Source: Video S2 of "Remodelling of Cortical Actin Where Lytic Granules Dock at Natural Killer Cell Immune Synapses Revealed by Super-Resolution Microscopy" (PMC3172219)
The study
The authors examine how receptors, lytic granules and actin are arranged where a human NK cell contacts a target cell. Optical tweezers place the target against the NK cell so that the contact lies in the confocal imaging plane and is seen face-on.

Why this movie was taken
To follow receptor and vesicles together in one live conjugate, listed as an early synapse. The NK line NKL expresses NKG2D-GFP (green, an activating receptor) and is loaded with Lysotracker Red (red, acidic vesicles including, but not only, lytic granules). The target is the B cell line Daudi expressing MICA, a ligand for NKG2D. Single panel; the grey layer is probably transmitted light (not stated). Stated rate 1 frame per second; the printed clock runs from 0 to 67 s over 55 frames. Scale bars 4 µm.

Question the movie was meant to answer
How are NKG2D and Lysotracker-labelled vesicles distributed at the contact, and does either distribution change over the recording?

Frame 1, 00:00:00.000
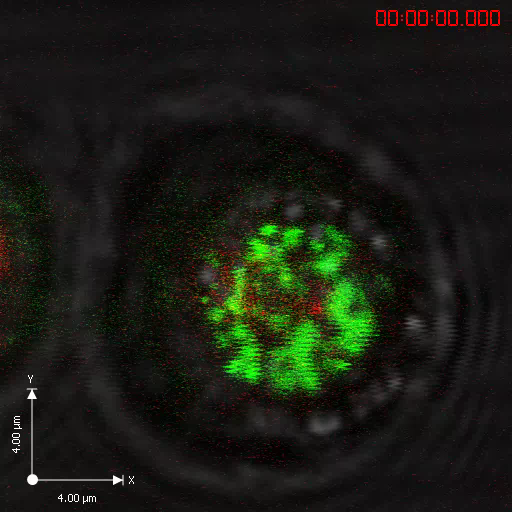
An NK cell decides whether to kill by reading ligands on the cell it touches. NKG2D binds MICA on the Daudi cell and, in human NK cells, signals through DAP10 to PI3K and Vav1, which drive actin remodelling and strengthen adhesion. In a full response, lytic granules gather at the microtubule-organizing centre, move with it to the synapse and pass through cortical actin to release perforin and granzymes. The movie asks whether receptor and acidic vesicles already have an arrangement in an early contact, and whether it shifts over about a minute.

NKG2D has already gathered at the interface: NKG2D-GFP fills a zone about 7 µm wide, well inside the cell outline, and is scarce elsewhere in this plane. The receptor forms separate clusters, arranged as a broken ring around a receptor-poor centre, probably because ligand binding and actin hold it in microclusters. Lysotracker is weak and diffuse in that centre and on one flank, with one brighter spot just inside the ring, so some acidic vesicles lie near the membrane, though the dye cannot identify them as lytic granules. No tight granule cluster is visible, which fits an early stage, or vesicles still deeper than this plane. One frame cannot show secretion.

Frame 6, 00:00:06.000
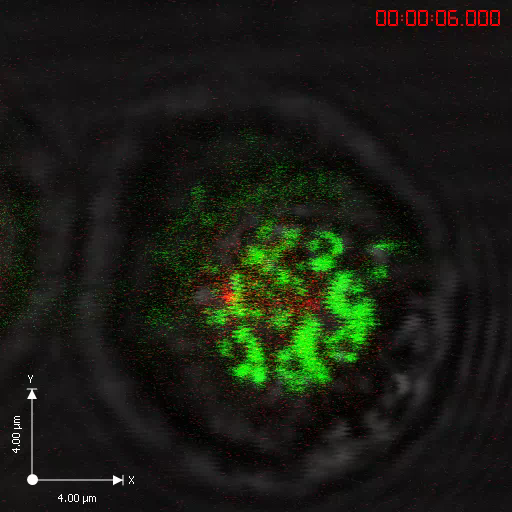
The NK cell keeps its receptor ring while individual clusters remodel within it. The large NKG2D assemblies hold their places for 6 s, which suggests receptors bound to MICA and restrained by the cortex rather than diffusing freely. One cluster on the upper arc opens into a small hooked loop by about 4 s, perhaps as local actin or membrane shape shifts.

An acidic compartment at the ring's flank, beside a strip of NKG2D, is already distinguishable by 1 s and roughly doubles in Lysotracker intensity by 5 to 6 s, while the weaker signal across the centre persists. A vesicle or small group already near the membrane there probably moved further into the plane; this shows neither docking nor release.

From about 4 s, faint NKG2D also appears beyond the upper ring, with a small patch outside its edge by 5 to 6 s. This could be membrane spreading over the target, but Lysotracker in the neighbouring cell fades as well, so a slight focus or tilt change could explain both this and the brightening compartment.

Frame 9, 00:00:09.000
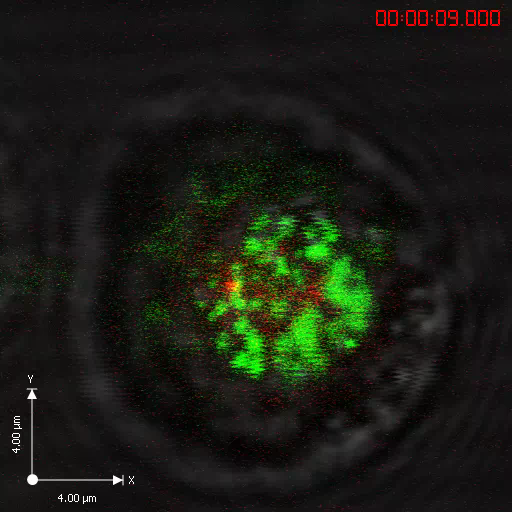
The NK cell keeps NKG2D in a broken ring with acidic compartments inside it, and neither is clearly redistributed in these 3 s. The flank compartment stays bright beside, and partly overlapping, its strip of NKG2D. By 9 s the clusters and this compartment have shifted together by roughly half a micrometre, so the contact probably moved as a unit while the vesicle stayed near its place, perhaps held by cortical actin or microtubules. Overlap in this plane does not show that the vesicle carries NKG2D or has docked.

The second Lysotracker concentration, beside the large receptor arc, is the spot seen there at 0 s. It brightens at 7 to 8 s and is back near its starting level by 9 s, so acidic vesicles probably sit there throughout and only briefly lay nearer the focal plane.

The lower and outer NKG2D clusters turn hazier at 7 s while the upper ones stay distinct. The neighbouring cell's signal drops at the same time, so a small tilt or focus change is likelier than cluster dispersal. The patch outside the ring fades too, weakening the earlier suggestion of membrane spreading.

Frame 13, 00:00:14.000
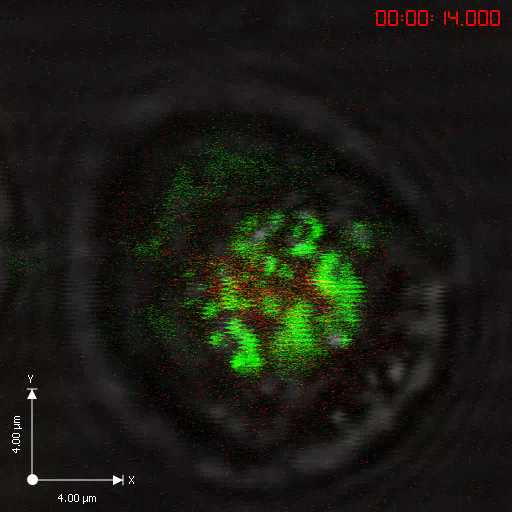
Acidic vesicles at the NK cell's synapse differ in how long they stay in view, while the NKG2D pattern lasts. The flank compartment, still compact at 10 s, loosens at 12 s and is no longer a distinct spot by 14 s, though the NKG2D strip beside it remains. The vesicle most likely moved out of the plane. Fusion would also dim Lysotracker by neutralizing the lumen, but nothing here shows release. This weakens my idea that it was held in place.

The concentration beside the large receptor arc, in contrast, persists from the start and lies against the arc's inner edge by 13 to 14 s, overlapping NKG2D after shifting about half a micrometre relative to the receptor clusters. Vesicles probably moved a short way toward the arc, or tilt brought deeper vesicles beneath it into view. The two concentrations coexisted from the beginning, so this is not one vesicle crossing the contact.

The upper NKG2D loop stays recognizable, so it is a lasting structure. Transmitted-light texture lies along parts of its rim and between nearby strips, so NKG2D there may outline membrane folds rather than flat clusters.

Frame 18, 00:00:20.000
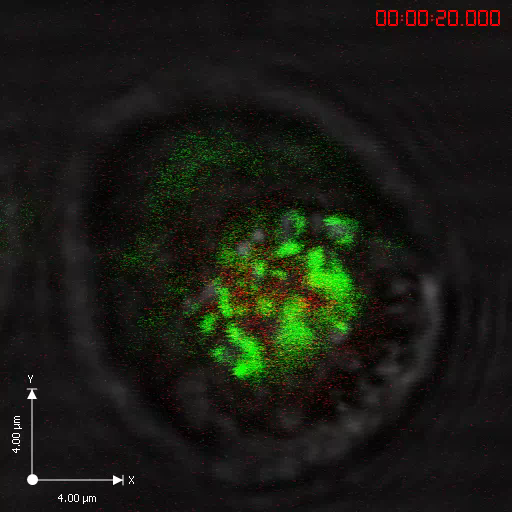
The NK cell reshapes its NKG2D at the edge of the synapse while the broken ring itself lasts. The patch just outside the upper arc, faint at 14 s, brightens and by 17 to 20 s forms a hook around a body visible in transmitted light. Meanwhile the neighbouring loop loses much of its upper rim and keeps its lower bar. Opposite changes so close together are hard to explain by a uniform focus shift, so the membrane probably folds or protrudes locally, perhaps driven by actin. The patch's return also means I discounted it too readily at 9 s, though receptor recruitment cannot be separated from membrane moving into the plane.

Acidic vesicles remain inside the ring. Their overlap with the large receptor arc shrinks after 17 s, and a small Lysotracker spot stands out at 18 to 20 s in the NKG2D-poor gap beside it. Vesicles probably shifted a short distance within that group or in depth; neither a single tracked vesicle nor release is resolved.

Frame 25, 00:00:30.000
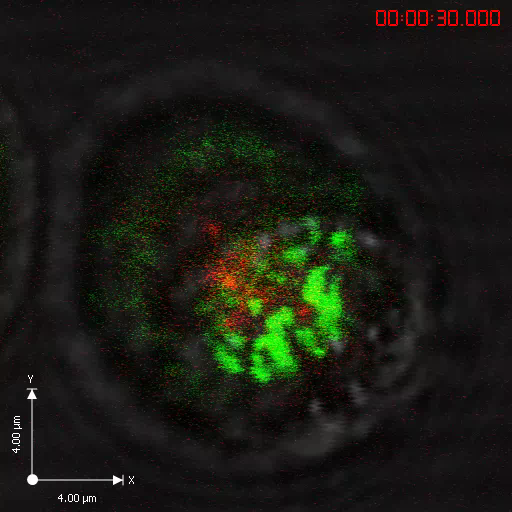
The synapse mainly appears to rock through the imaging plane, and this reveals acidic vesicles lying just behind the NKG2D-bearing membrane. At 23 s the large receptor arc and lower cluster blur while Lysotracker strengthens there and the upper and flank clusters stay sharp. By 30 s the arc and lower cluster are crisp, the flank strips have faded, and Lysotracker is bright on that flank, partly beyond the former ring edge. The plane probably cuts deeper into the NK cell wherever receptor fades, although vesicle movement during the unsampled 27 to 30 s could also contribute. Some vesicle approach I inferred at 13 to 14 s may therefore have been tilt.

The arc's recovery by 27 s argues against dispersal or internalization of its NKG2D. A small Lysotracker spot, distinct again at 27 and 30 s, occupies the receptor-poor gap beside it. An acidic vesicle may be close to the membrane there, but its identity and docking remain unresolved.

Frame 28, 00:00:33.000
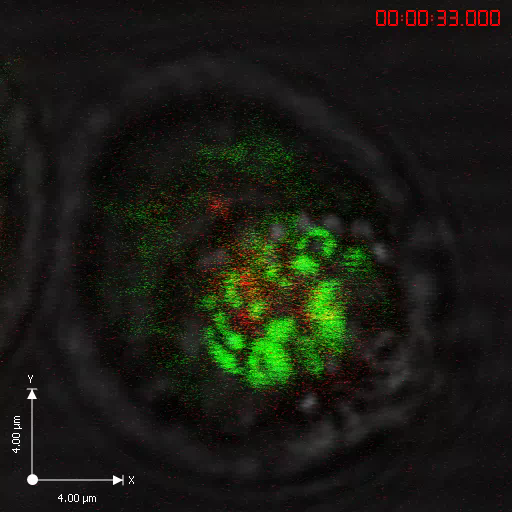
The synapse rocks back over these 3 s, and the NKG2D-bearing membrane on the flank returns to the plane. The flank strips sharpen as Lysotracker there weakens, while the large receptor arc and its lower neighbour turn hazy. By 33 s Lysotracker overlaps that arc and its small spot in the gap is no longer distinct. This reciprocal exchange supports tilt over receptor loss, and the overlap may be vesicles lying behind the membrane.

The upper NKG2D hook becomes a nearly closed ring about 1.6 µm across by 32 to 33 s, around a receptor-poor centre. It may be the membrane of a small protrusion or invagination cut across, closing either by remodelling or as the plane meets more of it.

One acidic compartment outside the receptor zone moves about 1 µm away from it, mostly before 32 s, while the upper receptor ring shifts the opposite way. Microtubule transport is plausible at that speed, though tilt could contribute. The vesicles show no net convergence on the synapse.

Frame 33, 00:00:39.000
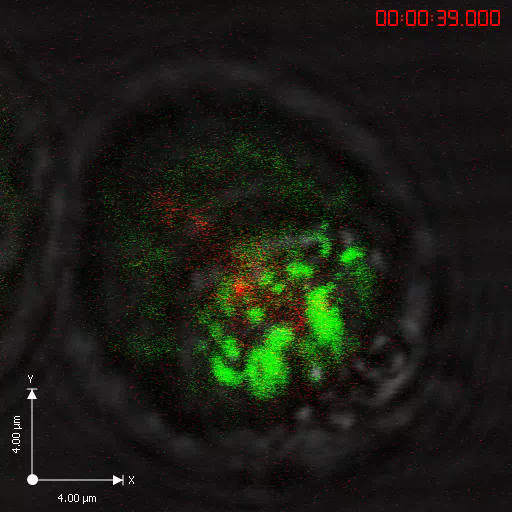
The NK cell keeps its large NKG2D assemblies while the receptor-bearing membrane at the synapse edge reshapes. The nearly closed upper ring opens into an arch by 34 s, breaks up at 35 s and is a thin hook by 39 s, while the patch beside it condenses into a bright cluster. The closed form was therefore transient, as expected of a ruffling fold or small protrusion, though a sloping membrane crossing the plane could look similar. The large receptor arc sharpens again, yet Lysotracker still overlaps it at 36 to 39 s, with more at its inner edge, so some vesicles probably lie close behind that membrane and tilt is not the whole explanation.

The flank Lysotracker, bright at 30 to 32 s and dimmer at 33 to 34 s, brightens again at 35 s as a compact spot among small NKG2D clusters and stays through 39 s. It keeps nearly the same place relative to the contact, so an acidic vesicle or small group has probably been confined there since 30 s and dipped briefly out of the plane; docking is unproven, and persistence argues against release from it. Outside the contact, the acidic compartment drifts about 1 µm around the receptor zone and a second is visible farther out from 35 s, so convergence is still not evident.

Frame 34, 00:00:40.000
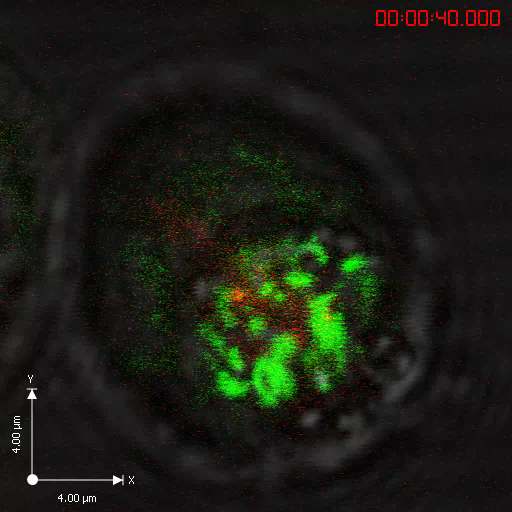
The NK cell's synapse moves as a unit over this second, with receptor and acidic vesicles keeping their relative places. The main NKG2D clusters shift together by roughly 0.4 µm. The compact Lysotracker spot moves nearly as far and stays among the small clusters, as do transmitted-light bodies beside the ring. This looks like displacement of the contact or cell, not receptor transport within the membrane. The spot's persistence extends its confinement, perhaps by cortical actin or microtubules, but still does not show docking.

Locally, the thin upper NKG2D hook thickens into an arch along a strip of transmitted-light texture, consistent with a membrane fold returning to the plane or reshaping. The large lower assembly again shows the receptor-poor slit or hole seen inside it at 30 to 35 s. Its return in the same assembly suggests a folded or curved membrane that comes in and out of the plane, rather than a uniform cluster. Outside the ring, the acidic compartment becomes more diffuse, with no clear convergence on the synapse.

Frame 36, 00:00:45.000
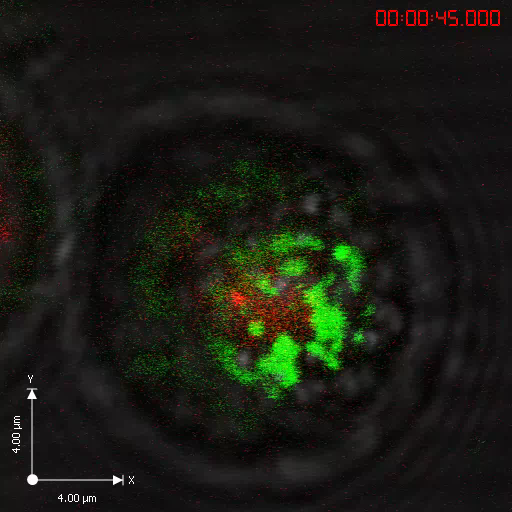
The NK cell now has acidic vesicles gathering in the receptor-poor centre of its synapse, largely bordered by NKG2D. Between 40 and 45 s Lysotracker in the centre rises by at least a third, while its total in the cell hardly changes and the large receptor arc stays sharp. Signal in the neighbouring cell also rises and the NK cell's outline changes, so a focus shift probably contributes. It is unlikely to explain everything, because the neighbour was at least as bright in the first seconds, when the centre was much dimmer. Vesicles have probably moved toward the centre, or toward the membrane there. The compact spot keeps its place, extending its apparent confinement to about 15 s; neither docking nor release is shown. Outside the ring, the acidic compartment is clearer at 41 s and diffuse by 45 s, without a visible path inward.

NKG2D-bearing membrane at the edge keeps reshaping. The lower-flank clusters fade by 41 s, and a curved strip borders a transmitted-light body there by 45 s. The outer patch joins the upper cluster as a hook. The lower assembly keeps its opening at 41 s and loses it by 45 s, as a curved membrane at changing depth would.

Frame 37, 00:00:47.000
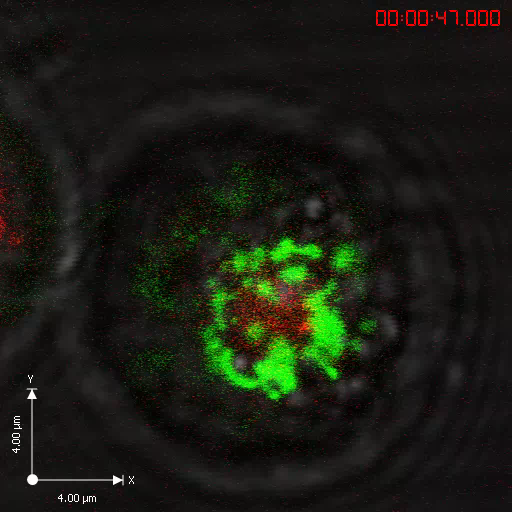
The NK cell's synapse now shows its most complete receptor border since the opening seconds, with NKG2D almost enclosing the acidic vesicles. The flank strips return and the lower-flank clusters, hazy at 45 s, become a sharp curve around the transmitted-light body. Return within 2 s, while the outer hook on the opposite side fades to a hazy patch, fits the contact rocking back through the plane better than new receptor recruitment. Parts of this ring were probably present but out of plane.

The acidic vesicles now form one central pool. Lysotracker in the centre is about half again as bright as at 40 s, the compartments outside the ring are no longer visible, and the cell's total is almost unchanged. This is inward redistribution in this plane, though no single vesicle is seen making the journey. The compact spot disappears just as NKG2D-bearing membrane sharpens beside it. It may have joined the pool, lain deeper than I suggested, or moved away; fusion could also dim it, but no release is shown. A bright spot abuts the large receptor arc, close to where Lysotracker spots have stood since the first frame, so acidic vesicles probably keep returning to or staying in that niche.

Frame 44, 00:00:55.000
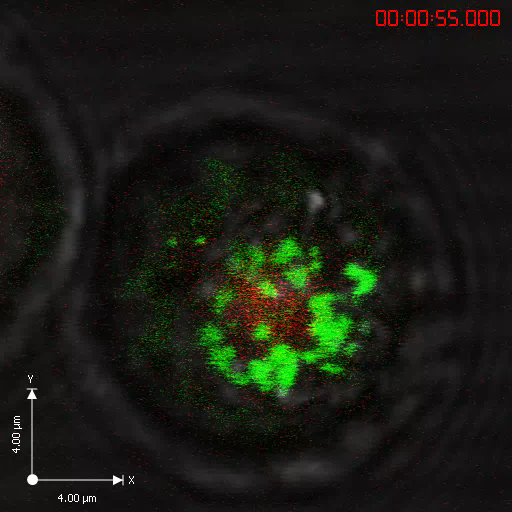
The NK cell keeps its acidic vesicles gathered in the receptor-poor centre while its nearly complete NKG2D border opens again. The flank strips fade after 49 s and the upper bar separates into clusters, while the large arc and lower assembly persist. The neighbouring cell's Lysotracker also fades by 52 to 55 s, so tilt or focus probably explains much of this. That completeness was therefore momentary in this plane, not a step toward a closed ring.

Outside the ring, the hazy patch sharpens into a crescent by 51 s, its centre about 1 µm farther around the edge, and lasts through 55 s. NKG2D was already faint there at 48 to 49 s, so a curved fold or protrusion entering the plane is as likely as receptor transport. Two small NKG2D puncta also become distinct well outside the upper flank by about 52 s and remain at 55 s, perhaps receptor clusters on membrane just coming into contact or into the plane.

The Lysotracker spot beside the arc fades into the central pool by about 52 s. The pool stays as concentrated as at 47 s despite the change in focus, so the gathering is not a momentary flicker; no release is resolved. Jagged cluster edges at 53 s reflect motion during scanning, not membrane ruffling.

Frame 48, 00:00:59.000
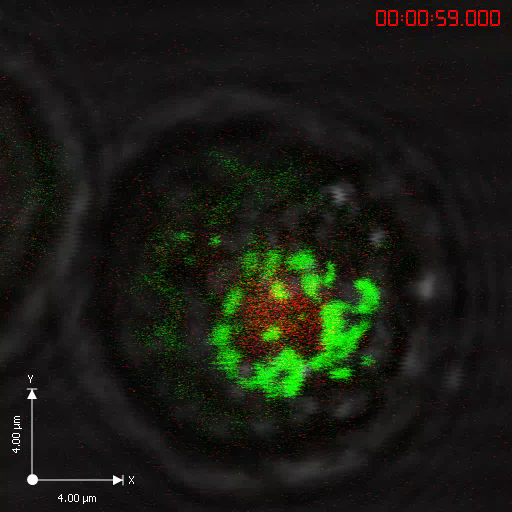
The NK cell carries its synapse along as a unit, with NKG2D clusters still around a central pool of acidic vesicles. Most clusters drift steadily about 0.5 µm in one direction. Upper clusters move farther than lower ones, so the contact probably also turns by a few degrees. Two small NKG2D clusters within the Lysotracker pool stay about 1.9 µm apart here and can be followed back to 24 s or earlier, as expected if cortical actin or bound MICA restrains them. They also show that the centre is receptor-poor rather than receptor-free; their overlap with Lysotracker need not mean that vesicles carry NKG2D. The two puncta outside the upper flank persist and shift with the contact, without visibly joining the ring, so they are probably anchored too.

Receptor-bearing membrane changes mostly after 57 s. The outer crescent approaches the large arc, and by 59 s the arc shows an outward limb separated by a slit. Flank strips sharpen simultaneously, so tilt probably contributes, although a local fold may also be reshaping. Turning of the contact could account for part of the crescent's earlier displacement too. The Lysotracker pool stays gathered but shows no further tightening or resolved release.

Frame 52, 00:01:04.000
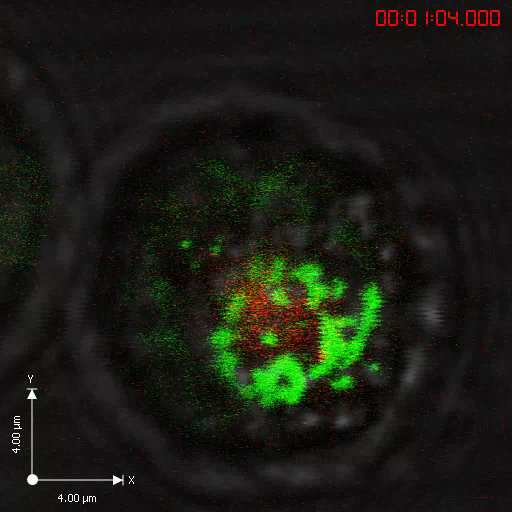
The NK cell's outer NKG2D-bearing membrane joins the main receptor border, probably as parts of one curved fold. A thin bridge links the crescent to the large arc by 60 to 61 s, and by 62 to 64 s the crescent continues into the arc's outer limb, enclosing a small receptor-poor gap. The lower assembly also opens into a ring around a clear hole. Since it showed the same opening at 30 to 35 s and at 40 s, its return favours a lasting curved structure seen at changing depth. Lysotracker is not evident in either opening, so neither looks like a passage occupied by acidic vesicles.

Lysotracker strengthens at the upper flank while NKG2D strips there turn hazy, again fitting tilt into deeper cytoplasm. A compact Lysotracker spot also builds at the arc's inner edge, distinct by 62 s and brighter at 64 s, where it overlaps NKG2D. An acidic vesicle or small group probably lies close behind that membrane, near where earlier spots stood; docking is not shown. The two small central NKG2D clusters persist, and the vesicle pool does not visibly condense further.

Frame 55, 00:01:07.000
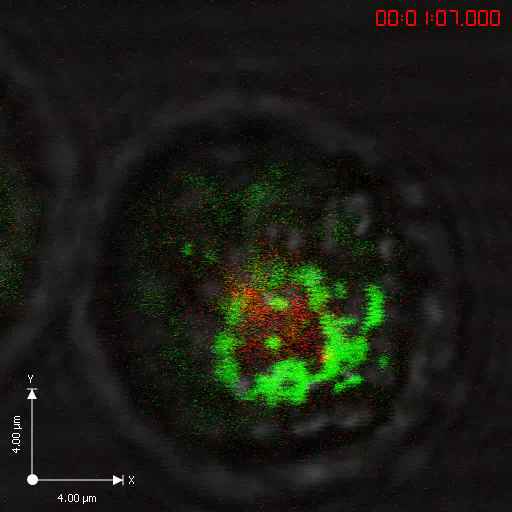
The NK cell's outer NKG2D-bearing membrane separates from the main border again. The crescent is still continuous with the large arc at 65 s, but a gap opens by 66 s and persists at 67 s. Both sides stay sharp, so a local fold probably reshapes or its connecting part leaves the plane; the connection seen from 60 s was brief, and I cannot tell whether the two remain joined at another depth. The lower assembly keeps its hole, though smaller.

Lysotracker condenses at the upper flank by 66 to 67 s beside hazy NKG2D, so acidic vesicles may gather there or deeper cytoplasm may enter the plane. The compact spot at the arc's inner edge holds its place from 64 to 67 s, so its vesicle is probably confined, and nothing suggests release from it. The two small central NKG2D clusters persist.

Over the whole minute, this contact keeps a broken, shape-changing NKG2D border, while its acidic vesicles become more concentrated inside it. About 17% of the cell's Lysotracker lay within 1.5 µm of the signal's midpoint during the first 27 s, against about 25% now, with little change in total. That is partial gathering in this plane; tilt limits finer conclusions, and no secretion is shown.

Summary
The NK cell reads MICA on the Daudi cell through NKG2D, whose signalling is known to drive actin remodelling and, in a full response, granule delivery to the contact. NKG2D is already clustered at 0 s, in a broken ring about 7 µm wide around a receptor-poor centre that holds small clusters and weak Lysotracker. The large receptor assemblies persist while membrane at the edge reshapes: an upper hook nearly closes at 32-33 s and breaks up by 35 s, and an outer crescent joins the main border at 60-65 s, then separates. Acidic vesicles start dispersed, with a flank compartment that brightens from 1 to 10 s and is lost by 14 s, and a spot beside the large receptor arc that recurs in nearly the same place through the movie. A compact spot holds its place from about 30 to 45 s and is gone by 47 s. Between 41 and 47 s the vesicles gather into one central pool, which lasts to the end. Rocking of the contact, most evident at 23-33 s, explains part of these changes. No secretion is resolved.

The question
The movie largely answers this. NKG2D forms a broken peripheral ring and keeps that pattern while its border reshapes. Lysotracker-labelled vesicles lie mainly in the receptor-poor centre, with some overlap at inner edges, and their distribution changes: the share of the cell's Lysotracker within 1.5 µm of its midpoint rises from about 17% (0-27 s) to about 25-28% (after 45 s), with little change in total. Focus alone does not explain this easily, because the neighbouring cell's signal was similar at 1-4 s and 47-49 s while the centre was nearly twice as bright at the later time. The paper's later recording of this conjugate shows a share of about 28-36%, so this movie probably catches an early part of polarization. Tilt still blurs sideways movement and depth; no vesicle is followed inward, docking and release are not shown, and Lysotracker does not identify lytic granules.

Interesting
1. Two small NKG2D clusters sit within the acidic pool and stay about 1.6-2.1 µm apart from 24 to 67 s. Cortical actin or bound MICA may hold them; persistence is fairly certain, the cause is not. Test with photobleaching, an actin reporter and a target lacking MICA.

2. NKG2D outlines hooks, a crescent and a hole that returns in the same lower assembly at 30-35, 40-41 and 58-67 s, some around transmitted-light bodies. The synapse may be folded, so bright NKG2D could partly reflect extra membrane. I am moderately confident of curvature, less of active folding. Test with a membrane dye, fast z-stacks and Arp2/3 inhibition.

3. A compact acidic spot stays near the small clusters for about 15 s, then vanishes, and spots beside the large arc recur within about 0.6 µm. Vesicles may pause at preferred sites. In other NK cells degranulation occurs at local actin hypodensities, and most granules that approach the membrane do not degranulate [PMC3172191]. Confidence in the pause is moderate, in fusion low. Test with an actin reporter, perforin or granzyme labelling, a pH-sensitive LAMP1 reporter and volumetric imaging.

